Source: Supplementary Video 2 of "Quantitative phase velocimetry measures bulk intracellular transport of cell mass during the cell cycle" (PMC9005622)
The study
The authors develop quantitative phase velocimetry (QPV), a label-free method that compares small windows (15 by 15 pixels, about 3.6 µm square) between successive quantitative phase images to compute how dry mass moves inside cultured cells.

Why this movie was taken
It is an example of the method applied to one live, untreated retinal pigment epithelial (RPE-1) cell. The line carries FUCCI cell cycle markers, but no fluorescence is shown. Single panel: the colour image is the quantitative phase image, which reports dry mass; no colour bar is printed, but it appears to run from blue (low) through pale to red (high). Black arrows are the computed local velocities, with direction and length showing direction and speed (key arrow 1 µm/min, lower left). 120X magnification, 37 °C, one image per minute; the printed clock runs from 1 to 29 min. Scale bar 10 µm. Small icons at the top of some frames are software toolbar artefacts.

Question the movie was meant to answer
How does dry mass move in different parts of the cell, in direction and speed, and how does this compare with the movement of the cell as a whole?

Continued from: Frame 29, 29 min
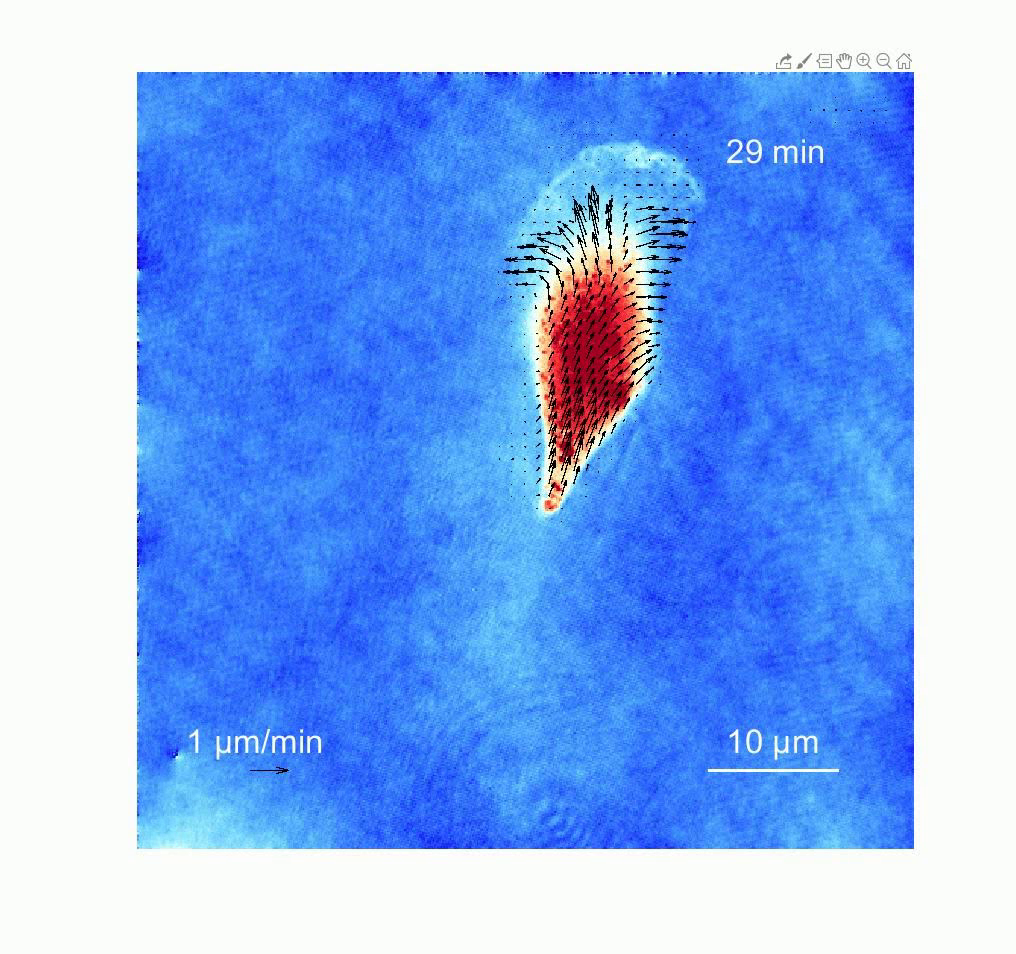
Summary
This RPE-1 cell crawls with a thin lamella in front, a thick body and an adhered tail, coupled loosely enough to move at different times. In crawling cells generally, actin assembly extends the front while myosin contraction pulls the rear in; neither is labelled here. Lengths follow the companion video of the same cell, because this movie's printed 10 µm bar spans about 20 µm; arrow speeds fit granule and body displacements only on that scale. From 1 to 16 min the rim advanced about 6 µm and the body about 5 µm while the thin tail tip held, so the cell stretched to about 72 µm. Flow came in bursts (6, 14, 16 and 19 min) with lulls between (7, 11, 17–18 min), and the body's displacement followed it. The tail tip faded from about 17 min, and from 19–20 min the tail retracted, probably by releasing or slipping adhesions. Tail granules moved roughly 7 µm between 21 and 29 min, the rim gained about 2 µm, and the cell ended about 10 µm shorter than at 16 min. The body drifted about 2.6 µm toward its concave flank by 14 min, then as far toward the convex flank from 18 min.

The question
Largely answered for the body. Its flow, usually 0.2–1 µm/min and forward with changing sideways components, mostly is whole-cell motion: the body travelled about 12 µm forward in 28 min (0.43 µm/min), where summed arrows predict about 13.5 µm, and the rim advanced about 10 µm. Body speed averaged about 0.3 µm/min before 14 min and 0.6 µm/min from 19 min. Departures from this motion are regional: the tail lagged, then outran the body as it retracted; the rear and front surged at different minutes (8–10, 16 min); and flow fanned near the lamella's base (1, 15, 29 min). The lamella was often quiet. Sideways flow at 15–16 min and vectors outside the cell at 7 min lack matching movement and are probably errors. Because arrows include whole-cell motion, they do not isolate intracellular transport, and one cell cannot generalize.

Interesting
First, the front corner on the convex side extended sideways by about 6 µm between 3 and 17 min, before the body turned that way (from 18 min). Local protrusion may steer the body. Confidence is low to moderate, from one turn. Test by photoactivating Rac at one corner and measuring the delay before body flow turns.

Second, tail retraction followed repeated forward surges, the body's pace roughly doubled as the tail gave way, and the body became denser per area by 29 min. Accumulated tension may release adhesions, with the freed tail no longer holding the body back and its material thickening the body. Retraction is certain, its cause is not. Test with labelled paxillin and myosin, traction force microscopy and myosin inhibition; integrated dry mass would separate redistribution from growth.

Third, ring-like bodies lay at the lamella's base, clearest around 17–21 min, near a ruffling rim. They could be macropinosomes; confidence is low, since lipid droplets or focus changes could look similar. Test with fluorescent dextran uptake and a lipid-droplet dye during phase imaging.

